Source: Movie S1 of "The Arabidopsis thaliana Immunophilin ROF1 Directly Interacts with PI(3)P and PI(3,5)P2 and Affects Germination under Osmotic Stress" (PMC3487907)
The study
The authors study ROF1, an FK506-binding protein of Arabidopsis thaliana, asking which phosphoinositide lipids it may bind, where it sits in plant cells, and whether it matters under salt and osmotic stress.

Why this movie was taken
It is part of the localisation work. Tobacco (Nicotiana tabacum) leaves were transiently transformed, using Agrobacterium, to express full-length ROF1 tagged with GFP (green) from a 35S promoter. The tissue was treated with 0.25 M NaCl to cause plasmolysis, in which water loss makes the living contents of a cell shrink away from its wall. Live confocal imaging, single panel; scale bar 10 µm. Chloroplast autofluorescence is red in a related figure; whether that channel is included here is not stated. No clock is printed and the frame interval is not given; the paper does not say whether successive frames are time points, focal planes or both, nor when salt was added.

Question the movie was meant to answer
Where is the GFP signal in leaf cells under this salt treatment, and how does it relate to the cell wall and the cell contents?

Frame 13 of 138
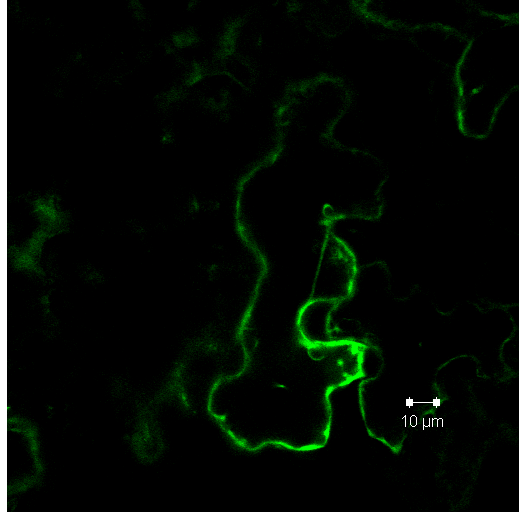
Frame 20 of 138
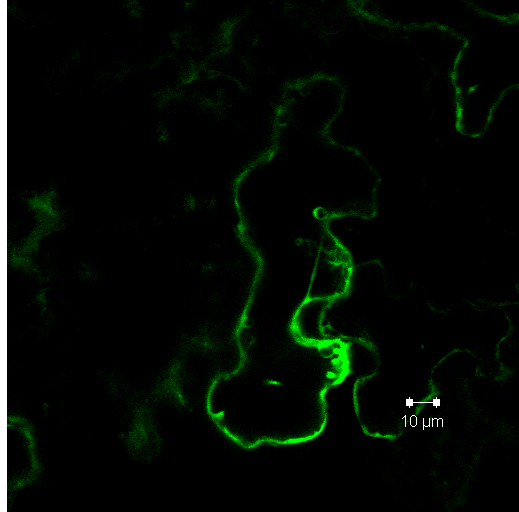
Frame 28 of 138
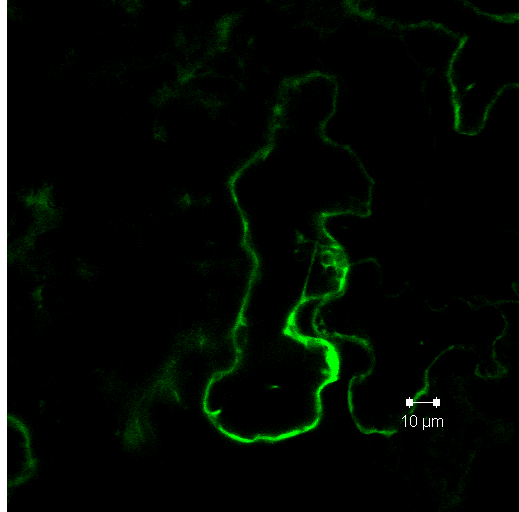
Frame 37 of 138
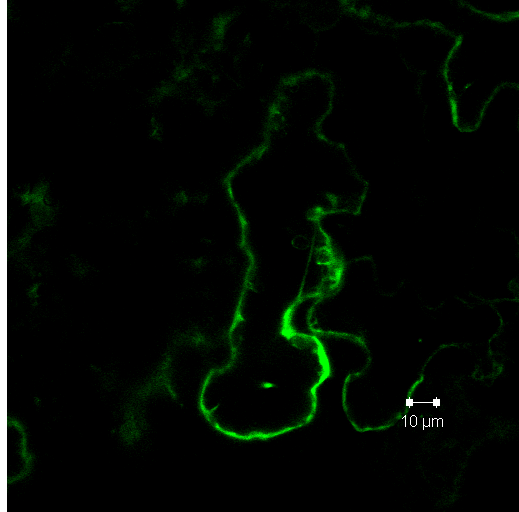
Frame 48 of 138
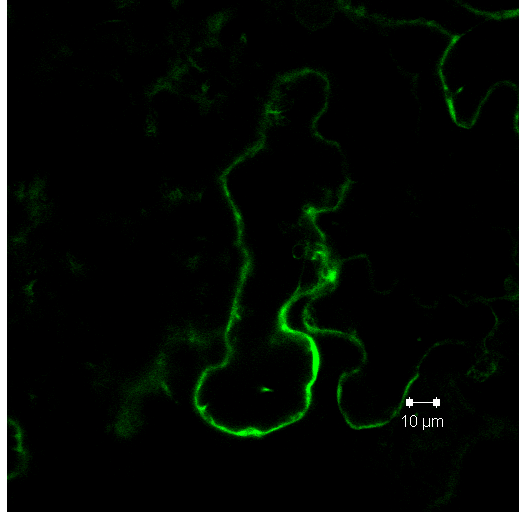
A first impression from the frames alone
One side of a shared wall detaches and the other stays, as if lobe curvature sets where plasmolysis starts. The bright cell's side lobe bulges outward and pulls back by well over 10 µm. The neighbour's edge that wraps this lobe keeps its curved shape to the last frame. The neighbour's own outward-pointing tip withdraws early, mostly by frame 28. Both cells therefore release bulges while the indented stretch holds. In plant cells generally, plasmolysis form depends on wall adhesion, cell shape and tension. My inference is that membrane tension pulls a bulge off the wall but presses an indentation onto it. Two facing cells across one interlocking wall act as an internal control, though local adhesion differences could give the same pattern.

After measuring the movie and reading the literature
Shrinking leaf cell drops bulges, keeps indentations
As one jigsaw-shaped tobacco leaf cell shrank in salt, its contents let go at 13 of 17 outward-curved stretches but stayed at 8 of 9 inward-curved ones, and across one shared wall it pulled back 15-19 µm while its neighbour stayed put for most of the movie.

A tobacco leaf epidermal cell expressing ROF1-GFP plasmolyses in salt. The first reader saw its side lobe leave a shared wall while the facing neighbour stayed, and proposed that local wall curvature decides.

Limits first. The cause cannot be tested here: nothing reports wall position, tension or adhesion, and only one cell is wholly in view. The other two movies are fixed roots.

The observation holds. The field slides about 20 µm left and 9 µm up; patches outside both cells and patches in the neighbour agree on this. After correction, the lobe retreats 50 pixels, 15-19 µm depending on how the bar is read. The neighbour's edge shows no measurable change from frame 12 to 88 and moves 1-2 µm by frame 136. It is continuous with the neighbour's tip, which withdraws about 5 µm, so it is unlikely to be residue. It does not hold perfectly: after about frame 60 its lower arm frays and its apex dims.

I then counted every curved stretch of the bright cell. By frame 136, 13 of 17 convex and 1 of 9 concave stretches had released; with a looser definition, 12 of 16 and 3 of 12. Curvature and gap correlate at 0.62, and the same tracing gives nothing on frame 6. An earlier hand-picked tally of 8 of 8 for each kind was too clean and is withdrawn.

Several results narrow the claim. Four convex stretches in the upper part of the cell held. One concave stretch inside the upper-right lobe went with it. The neighbour's far wavy edge, bulges included, moved only about 1.5 µm. At frame 13 only one convex stretch had released. So curvature sign biases where this cell lets go; it is not sufficient, and it does not set the time.

The simplest reading is mechanical: a shrinking protoplast shortens its outline, cuts across bulges and is pressed onto indentations. That is inferred, and close to what geometry alone requires. Uneven adhesion probably sets the order and the exceptions. The facing cells are a comparison rather than a control.

The source paper uses the movie only to show that the signal is not tied to the wall; Figures 6 and 7 show no plasmolysis steps. The nearest paper I opened reports unequal attachment on both sides of shared moss walls and leaves its placing unexplained. What remains new is the link to curvature in a lobed cell, in one cell and one wall. I rate it a new case of a known kind, worth counting over many labelled cells.

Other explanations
1. Uneven wall adhesion or plasmodesmata (about 25% as main cause, likely a contributor). For: four held convex stretches, the neighbour's almost immobile far edge, unequal release times, late fraying. Unequal attachment on two sides of a flat wall is known in moss. Against: must match curvature sign at 21 of 26 stretches of this cell.
2. Regional shrinkage: the lower and right parts of the cell plasmolyse more whatever the curvature (about 5% alone). For: the held convex stretches cluster in the upper part. Against: held indentations sit between released bulges in the lower and right parts.
3. The arc is residue of the bright cell (about 4%). Against: continuous with the neighbour's moving tip edge. For: not separable before frame 11.
4. Drift or focus (about 1%). Drift is real and removed, and patches outside both cells give the same value. Shifts of 1-2 µm are within its scatter.

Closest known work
Nearest, PMC7796084 (opened): in 603 plasmolysed moss cell pairs one protoplast can stay on a shared wall while the other detaches; in 86% at least one is fully attached; the authors say it is unclear how connected areas are defined. Same: asymmetric release across one wall. Left as new: relation to local wall curvature in a lobed cell, over time.
PMC5853952 (passages read): convex plasmolysis often at the apex, concave along the side; adjacent cells often pull away in the same region. No lobes.
PMC4844282 (passages read): concave and convex forms, set by cell type, cytoplasm viscosity and osmoticum. No site-by-site geometry.
PMC5532237 (passages read): membrane tension favours detachment from the cortex at concave regions in Dictyostelium; an analogy only.
Searches found no curvature-resolved plasmolysis of pavement cells; older book literature was out of reach.

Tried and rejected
Hand-picked 8 of 8 tally: replaced by the full count, which has exceptions. Flood-fill segmentation: failed in several frames, its p values discarded; in a check some usable-looking frames gave lower rho (0.27-0.47), in the same direction. The neighbour's lobe within the C-shaped indentation: its inner line moves first towards and then away from the indentation, identity unclear, not counted. Patches that stuck to the image edge or scale bar were not used for drift.

